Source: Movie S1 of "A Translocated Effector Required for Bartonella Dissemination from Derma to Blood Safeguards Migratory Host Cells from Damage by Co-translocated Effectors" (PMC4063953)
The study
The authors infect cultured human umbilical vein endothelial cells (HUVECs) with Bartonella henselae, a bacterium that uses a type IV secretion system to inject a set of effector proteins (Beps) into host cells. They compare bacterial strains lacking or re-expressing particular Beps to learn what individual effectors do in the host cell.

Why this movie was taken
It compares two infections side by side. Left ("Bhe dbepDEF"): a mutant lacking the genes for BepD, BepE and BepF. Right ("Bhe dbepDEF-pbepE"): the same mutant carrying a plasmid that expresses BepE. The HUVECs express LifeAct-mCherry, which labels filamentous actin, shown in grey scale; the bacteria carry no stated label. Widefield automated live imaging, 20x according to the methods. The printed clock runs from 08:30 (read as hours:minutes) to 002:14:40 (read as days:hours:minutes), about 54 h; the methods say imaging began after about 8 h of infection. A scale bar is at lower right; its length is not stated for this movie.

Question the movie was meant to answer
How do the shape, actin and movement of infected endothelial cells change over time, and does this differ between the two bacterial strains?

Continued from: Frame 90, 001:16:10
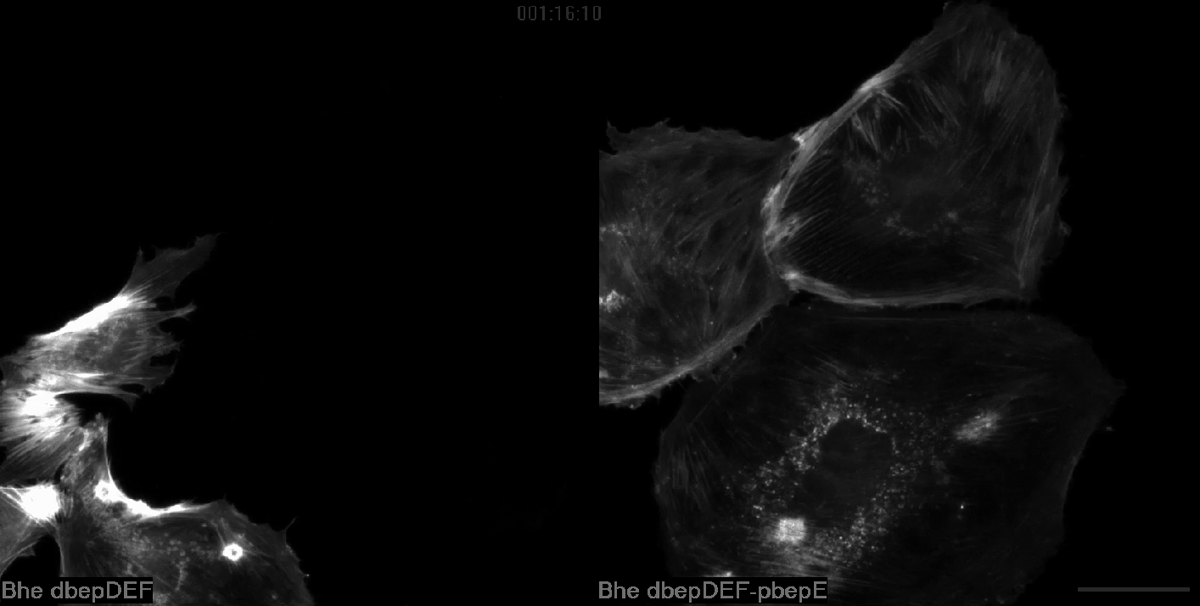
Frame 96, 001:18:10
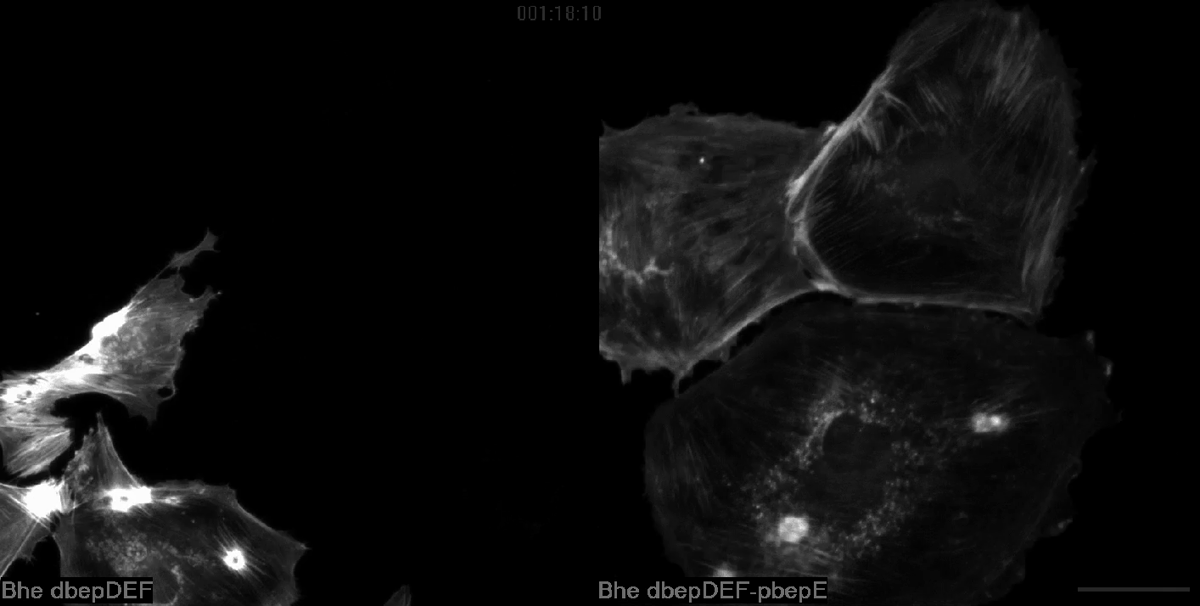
In the mutant infection, the upper cell starves its old front of cytoplasm and builds a new one beside it. Its forked tip stays anchored while the base narrows, leaving only a thread by 17:30. The flank meanwhile spreads into a broad lamella that nearly reaches the tip by 18:10. The "leading tip" has thus become a stretched tether, probably thinned by tension faster than its adhesions turn over. At the opposite end, the margin hollows by 17:50 and one rear process is gone by 18:10, leaving a narrower rear and at most a faint speck. A gap widens between this cell's flank and the fibre-rich lobe below, but the two remain joined near the rear.

The rounder cell reverses another collapse. Its margin spreads beyond the drawn-out actin, which begins to shorten by 18:10 toward the dark-cored upper focus at its end, so the two sites are converging. Its upper corner remains a tense spike.

With BepE, the giant cell rounds off its pointed corner and spreads opposite, without leaving a long tail. Its newer focus brightens briefly at 16:30, then becomes compact and lobed. The upper cell again yields ground as its left neighbour advances.

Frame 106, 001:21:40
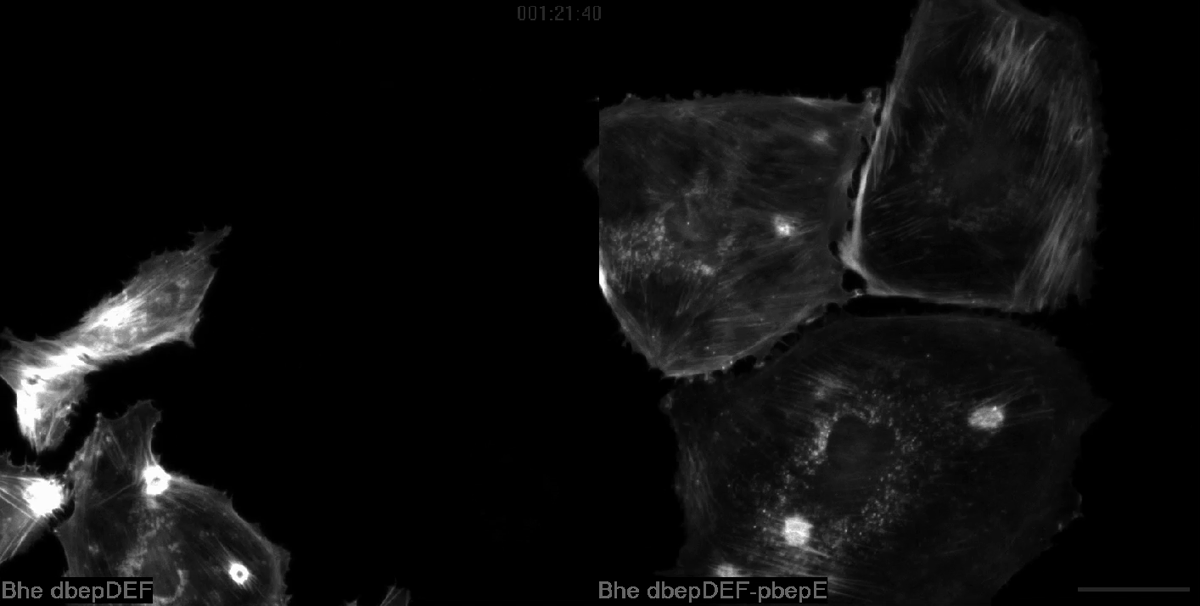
In the mutant infection, the upper cell rescues its front while its rear fails again. New lamella bridges toward the stranded tip, encloses a hole by 19:50 and closes it by 20:40, so the thinned tether was reversible. The fibre-rich lobe meanwhile narrows to a stalk behind a fan-shaped, attached tip; by 21:40 the fan has narrowed and drawn back a few micrometres, and the lobe has shortened into a dense stub. It stays continuous with the upper cell throughout, and no second nucleus comes into view, so it is probably that cell's rear. Contraction probably outran adhesion release there. The rounder cell compacts its drawn-out actin into a dark-cored focus and broadens its tense spike into a small lamella.

With BepE, the left neighbour advances its body as well as its edge, bringing its perinuclear puncta into view. Actin flares at its border around 19:10, then persists as a focus as the margin moves past, perhaps around bacteria. The upper cell withdraws and gaps open along their contact, but no long tail appears.

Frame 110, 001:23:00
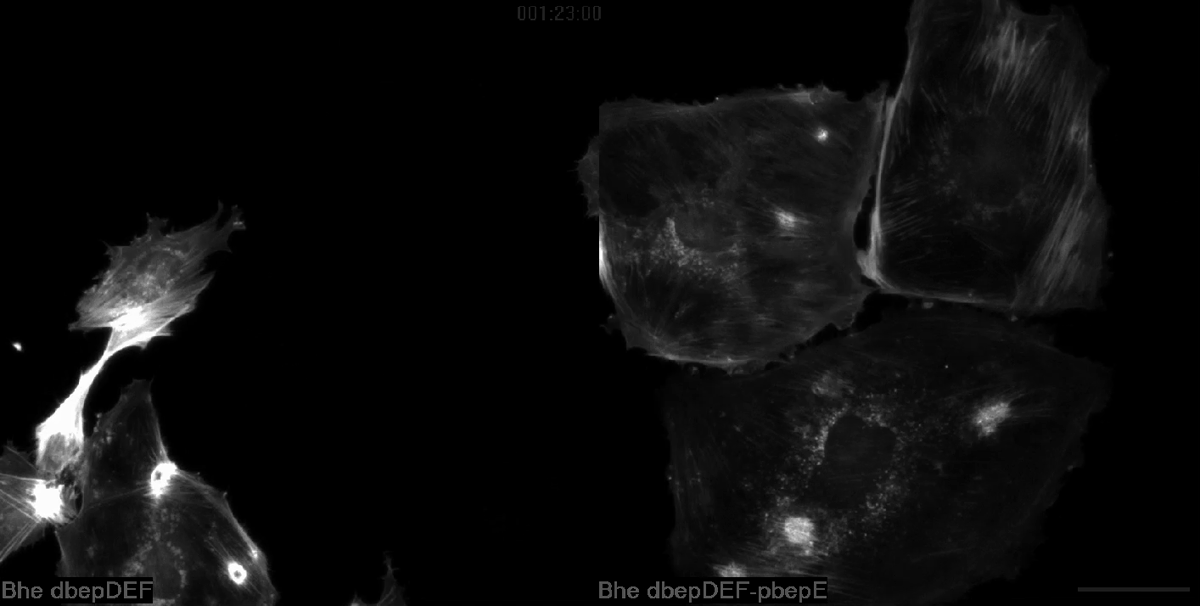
In the mutant infection, the upper cell stretches because its rear stays anchored while contraction narrows its middle. A waist forms by 22:00 and becomes a thin, actin-rich stalk by 23:00, while the nucleus-bearing body widens and its ruffled front advances only slightly. The rear's side attachments thin to two spikes by 22:20. By 22:40 both are gone, leaving a detached bright remnant near the longer one's former tip, probably torn membrane and actin. The rear also spreads a faint lamella toward the neighbour's focus, so it renews its hold there even as it is pulled. Tension still seems to exceed adhesion turnover. The rounder cell's ringed focus elongates as its flank draws inward and its upper lamella sharpens to a point.

With BepE, the left neighbour and upper cell open a larger hole at their contact by 22:40, then partly reseal it. The neighbour rounds off its lower corner without a tail. Its upper focus brightens and compacts while the middle one loosens, so foci remodel beside intact margins.

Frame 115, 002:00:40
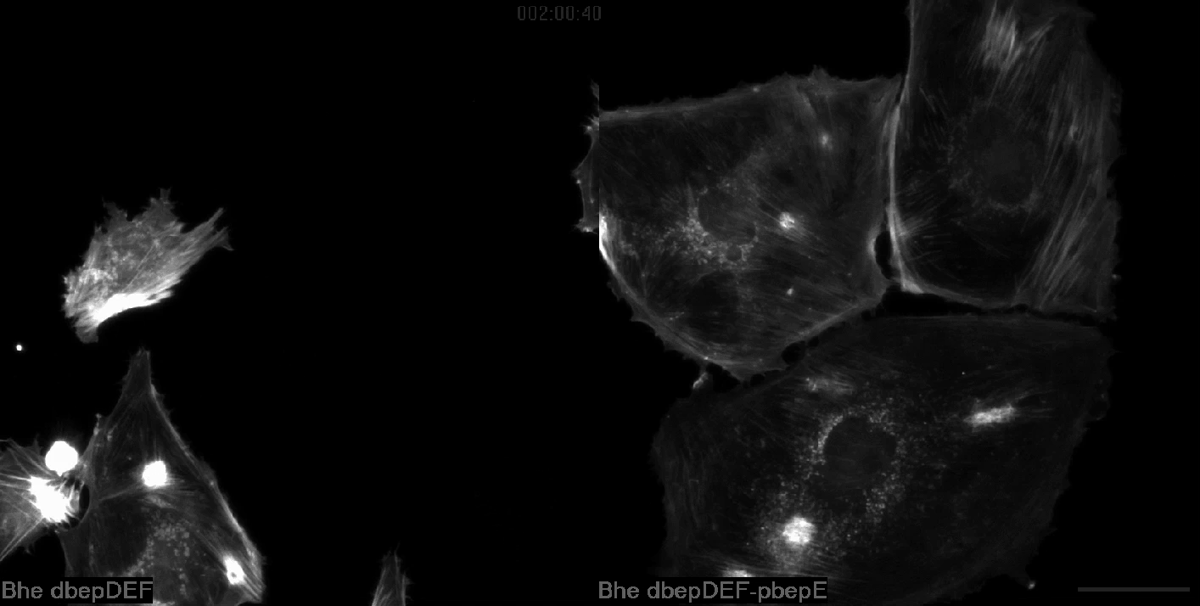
In the mutant infection, the upper cell breaks in two because its rear never lets go. The stalk thins to a faint thread by 23:20 and has parted by 23:40, so contraction exceeded its strength before the adhesions released. The severed rear draws into a dense, rounded body beside the neighbour's focus. It is probably a cytoplasmic fragment without a nucleus, its brightness partly reflecting thickness as it rounds. The nucleus-bearing part survives, reseals behind a thick, concave actin band and begins a small protrusion from its lower corner. Its old front scarcely advances, so losing the tether has not restored efficient migration. The rounder cell straightens its flank beyond its ringed focus, whose dark core is no longer visible after 00:00, through compaction or signal saturation.

With BepE, the left neighbour and upper cell narrow and reopen their contact hole. The neighbour's upper focus weakens, while the giant cell's right focus elongates. All three remain broad and intact, so only the mutant infection shows fragmentation here, though still in one cell.

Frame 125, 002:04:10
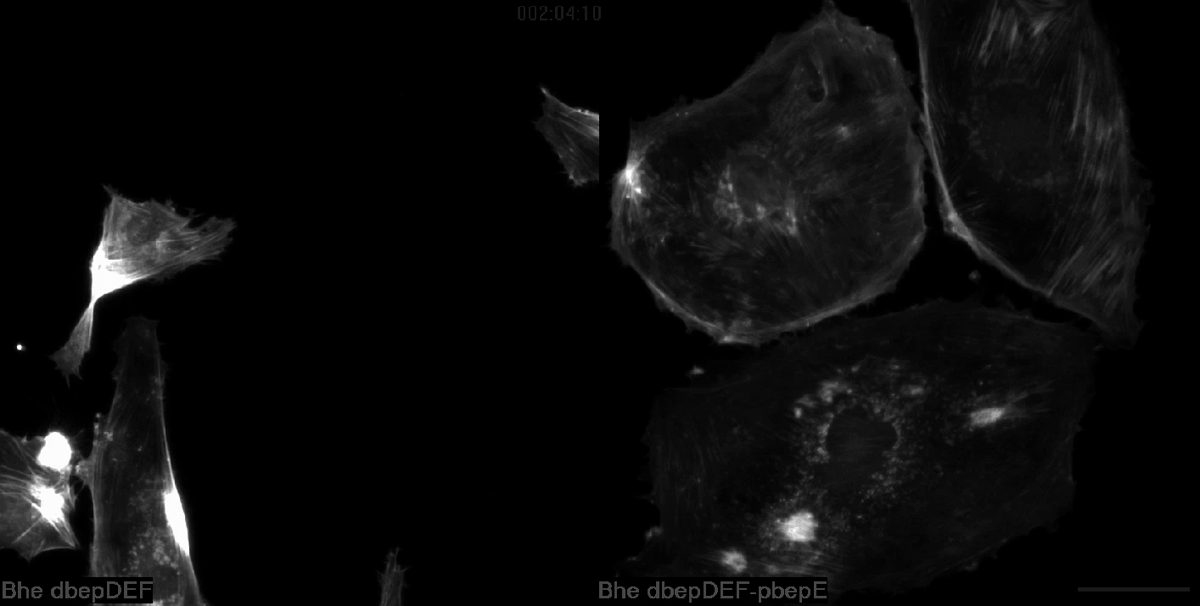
In the mutant infection, the rounder cell's actin sites appear to be reeled together by contraction along one flank. That flank sweeps inward until it meets the central focus near 02:20; the focus then slides along the edge and merges with the marginal one by 04:10. These foci are therefore movable loads on a contractile cable rather than fixed anchors. Meanwhile the tip widens and advances, so the cell still protrudes as it narrows. The upper cell's new corner protrusion lengthens gradually, then the adjacent margin collapses between 03:30 and 04:10, leaving a fan-tipped stalk. An intended front has probably become another tethered tail. The severed fragment stays compact and does not respread.

With BepE, the left neighbour advances its upper margin while its trailing edge pulls in smoothly, compacting an actin arc into a small cap by 04:10 without a tail. Its middle focus disperses. The upper cell shifts away, opening a three-cell gap, while the giant cell keeps its foci. Rear release thus still differs more clearly than protrusion.

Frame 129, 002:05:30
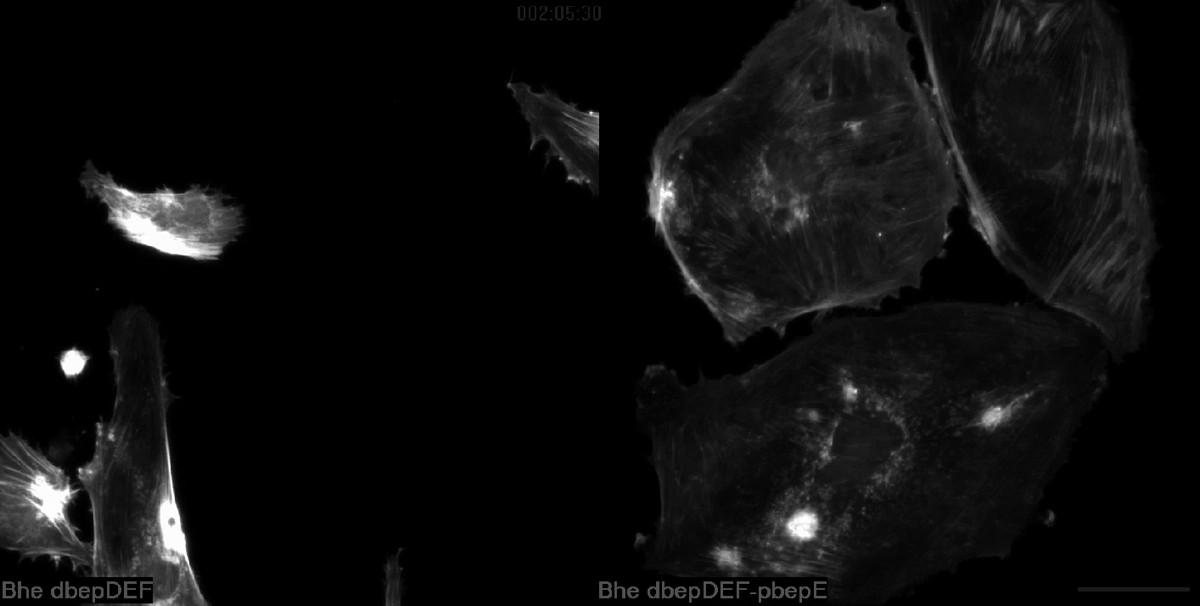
In the mutant infection, the upper cell breaks its tail a second time, because contraction again severs the stalk before the tip's adhesions let go. The stalk parts between 04:10 and 04:30, stranding the fan. The fan shrinks to a spiky star by 04:50 and rounds up by 05:30, probably as its own actomyosin contracts and its anchors fail. The parent cell recoils, then pulls in a pointed lower corner after 05:10. This leaves a thick actin band along the edge opposite its advancing upper corner. The older fragment blurs at 04:50 and vanishes by 05:30, more likely detached and out of focus than resorbed. In the rounder cell, the merged focus regains its dark core, so compaction had not destroyed the ring.

With BepE, the left neighbour draws its trailing side in several micrometres or more without a tail, and its lower margin hollows to a corner. The giant cell extends its right corner while withdrawing below it, leaving only a small speck, so its retraction is not perfectly clean. Gross fragmentation still occurs only in the mutant infection.

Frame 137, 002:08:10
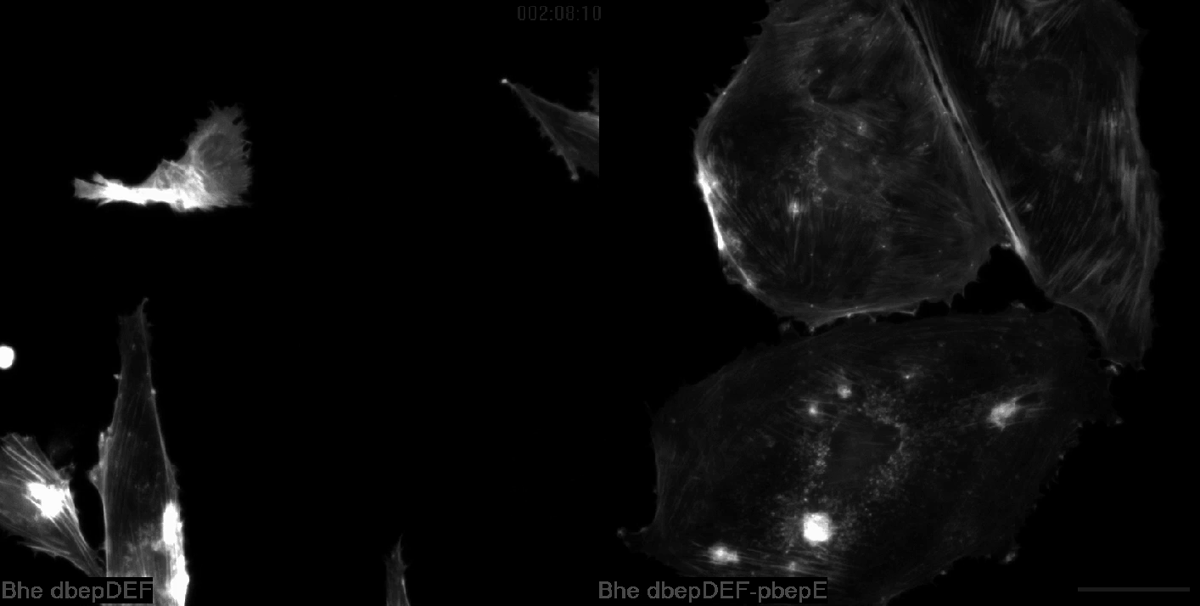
In the mutant infection, the upper cell reverses polarity, so the corner I called advancing ends as its rear. From 06:30 the nucleus-bearing end sends out spiky protrusions. These fill into a fan-shaped lamella by 07:50 and the nucleus-like oval shifts into it, while the opposite end narrows to a dense actin bar still anchored at its blunt tip. The cell can thus build a front, but tension probably converts the old one into another tether. The severed fragment stays compact and slides about 30 µm away from the rounder cell between 06:30 and 07:30, without spreading, probably drifting on weak attachments. A further mutant-infected cell, partly in view, narrows its broad margin to a pointed process with a bright tip by 07:10. The rounder cell loses its broad tip to a narrow point. A second, dark-cored focus appears along its flank and lies against the first by 08:10, consistent with further contractile reeling.

With BepE, the left neighbour keeps withdrawing its trailing side without a tail; its marginal actin condenses, loosens around 07:50 and recondenses. Its body shifts toward the upper cell and their gap narrows to a slit. The giant cell keeps its main foci and reshapes its left corners.

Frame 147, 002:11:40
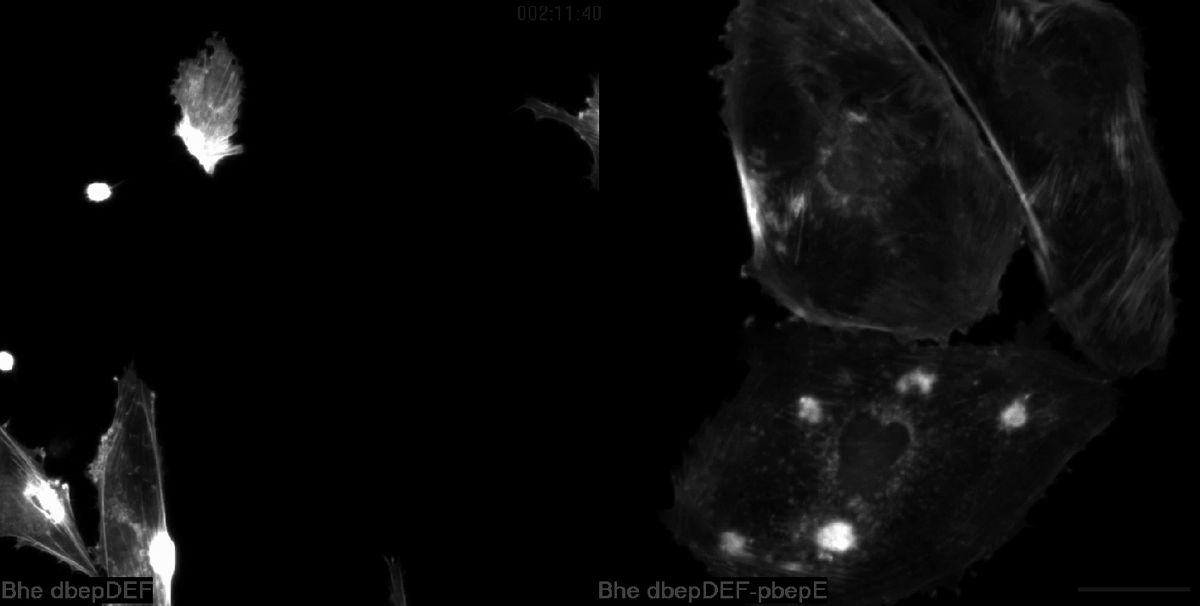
In the mutant infection, the upper cell tears off its rear a third time, showing that it can polarize and advance but still cannot release its tail. As the nucleus-bearing front moves away, the old end is drawn into a stalk while its tip stays nearly fixed. The stalk parts between 10:40 and 11:00; the cell recoils behind a dense actin cap and moves on, while the fragment rounds up by 11:40 with a fine thread still attached. Myosin tension probably exceeds the stalk's strength before its adhesions turn over. Elsewhere release or holding does not end in tearing: the rounder cell withdraws its pointed tip without a visible remnant as its flank foci compact into one mass, and the partly visible cell keeps its thinned process intact while the bright tip splays into fine filaments after 09:40.

With BepE, the giant cell builds two small perinuclear specks into large foci, one horseshoe-shaped by 11:40, probably around bacteria. It also pulls in its pointed left corner, and the left neighbour draws in its actin-lined trailing side, both without long tails. Extensive invasome-like actin therefore does not by itself cause fragmentation.

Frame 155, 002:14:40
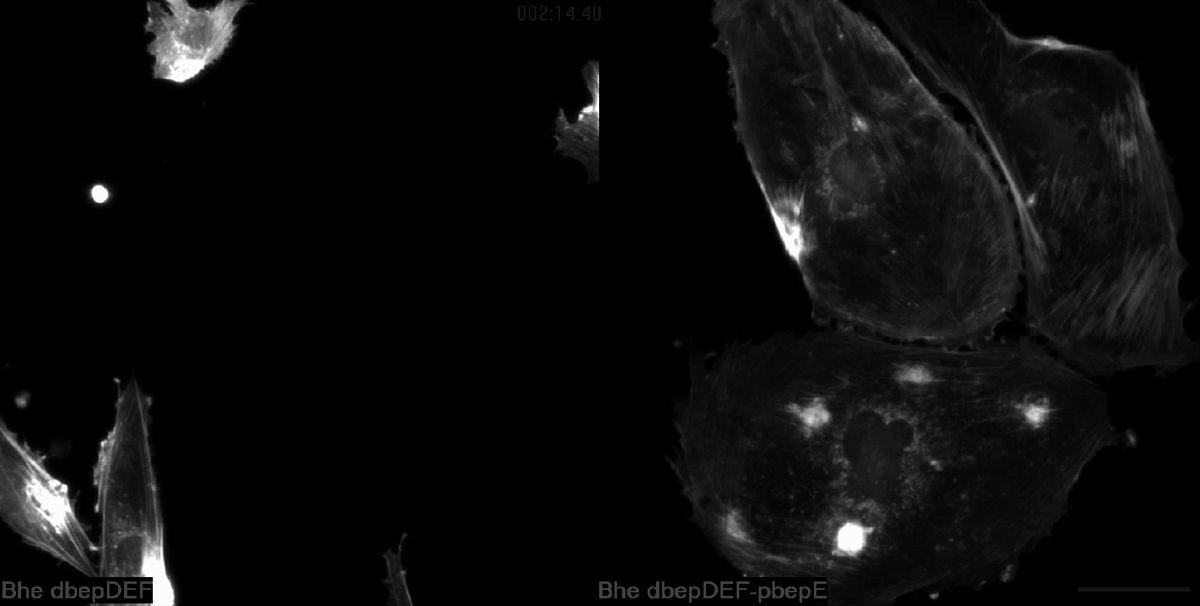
In the mutant infection, the upper cell finally frees its rear almost cleanly. Behind its moving nucleus, the actin-rich end tapers between 12:50 and 13:30, then shortens and rounds by 14:20, leaving at most tiny specks. The partly visible cell also draws in its pointed process by about 15 µm after 13:10 without a remnant. The defect is therefore unreliable release, not complete failure. The newest fragment loses its thread and becomes a compact sphere that never respreads. Lack of a nucleus does not by itself explain this, since enucleated fibroblasts can spread within hours (PMC7500557); lost adhesion or persistent contraction is likelier. The fragment severed before it holds its place until 13:30, shifts by 14:20 and blurs at 14:40, probably detaching.

With BepE, the left neighbour withdraws its lower corner without tearing as marginal actin slides with the edge and compacts into a fibrous wedge. The giant cell's horseshoe focus already loosens by 12:00, so it was transient, while its lowest focus compacts. Its right corner rounds off, leaving only specks.

Across these few cells, BepE probably protects rear release. In other work, BepC activates RhoA through GEF-H1, its delivery alone fragments these cells, and BepE counters it (PMC7842960), a plausible source of the excess tension here.

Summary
Endothelial cells move by extending actin-driven lamellae while myosin contraction pulls in a rear whose adhesions must let go. At 08:30 all cells are spread and intact. In the mutant infection, strong actin foci assemble and margins repeatedly cave in (first by 16:00) and respread. From 001:02:10 the elongated, later "upper", cell stretches between anchored sites. It leaves a torn tail remnant by 001:03:10, then severs its rear at about 001:23:40, 002:04:30 and 002:11:00. It still builds new fronts, reverses polarity and moves away, and releases almost cleanly by 002:14:20. The severed pieces round up, and none respreads. Its neighbour collapses and repairs, shifts its nucleus (001:08:50–001:12:10), and ends narrow at 002:14:40.

With BepE, cells also build foci, change direction and withdraw edges, but remain broad and joined by remodelling contacts. They leave at most small specks. Contraction probably outruns adhesion release in the mutant infection, and BepE probably restores the balance.

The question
The movie answers partly. Two mutant-infected cells become narrow, with concave, actin-lined edges, and one repeatedly tears its tail (001:02:10–001:03:10, 001:22:00–001:23:40, 002:04:10–002:05:30, 002:10:40–002:11:40). BepE cells stay broad and retract without long tails (16:20–19:10, 001:16:10, 002:00:40, 002:14:40). Both infections protrude, move and form actin foci, so rear release is the clearest difference. It is not absolute: mutant-infected cells also released without obvious remnants (12:10, 001:08:50, 002:14:20). Only a few cells are seen, one doing nearly all the tearing, and starting size, crowding and infection load differ or are unknown. This movie has no uninfected or BepD/BepF control, and tension and adhesions are inferred. Companion Movie S3 points the same way: a cell infected with a mutant lacking only BepE is drawn into a stalk and severed, while large cells with BepE restored stay spread, though a rounded body also appears at their edge. BepD and BepF loss is therefore not needed for tearing.

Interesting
Actin foci behave as movable contractile loads. In the mutant infection they slide onto a collapsing margin and join (001:15:30–001:19:10), then merge along a flank (002:00:40–002:04:10), and a dark core later reappears. In the wild-type infection of Movie S2, where bacteria are labelled, the brightest actin foci lie on bacterial clumps, so the foci here probably surround bacteria too. Labelled bacteria in these strains, laser cutting of the linking fibres and bepG deletion would test this.

The torn cell survives repeated loss of its rear and can repolarize (002:05:30–002:08:10). Tension could therefore damage migration without killing quickly. In other work, delivering BepC alone fragments these cells through GEF-H1 (PMC7842960), so BepC is a strong candidate. I am confident of the survival, less so of the cause. Vinculin or paxillin imaging, traction force microscopy, ROCK inhibition and bepC deletion would separate excess tension from slow adhesion turnover.

The giant BepE cell's dark nuclear area is a smooth oval at 002:04:10 and notched from about 002:10:20 to 002:14:40. The notch could be a deformed nucleus or two overlapping nuclei, which a DNA label would tell. Its perinuclear puncta look dimmer than at 08:30, but the printed labels dim by about 70% over the same time, so display scaling alone could explain this and brightness cannot be compared across the movie. Similar puncta occur in uninfected cells in Movie S2, so they need not reflect infection.

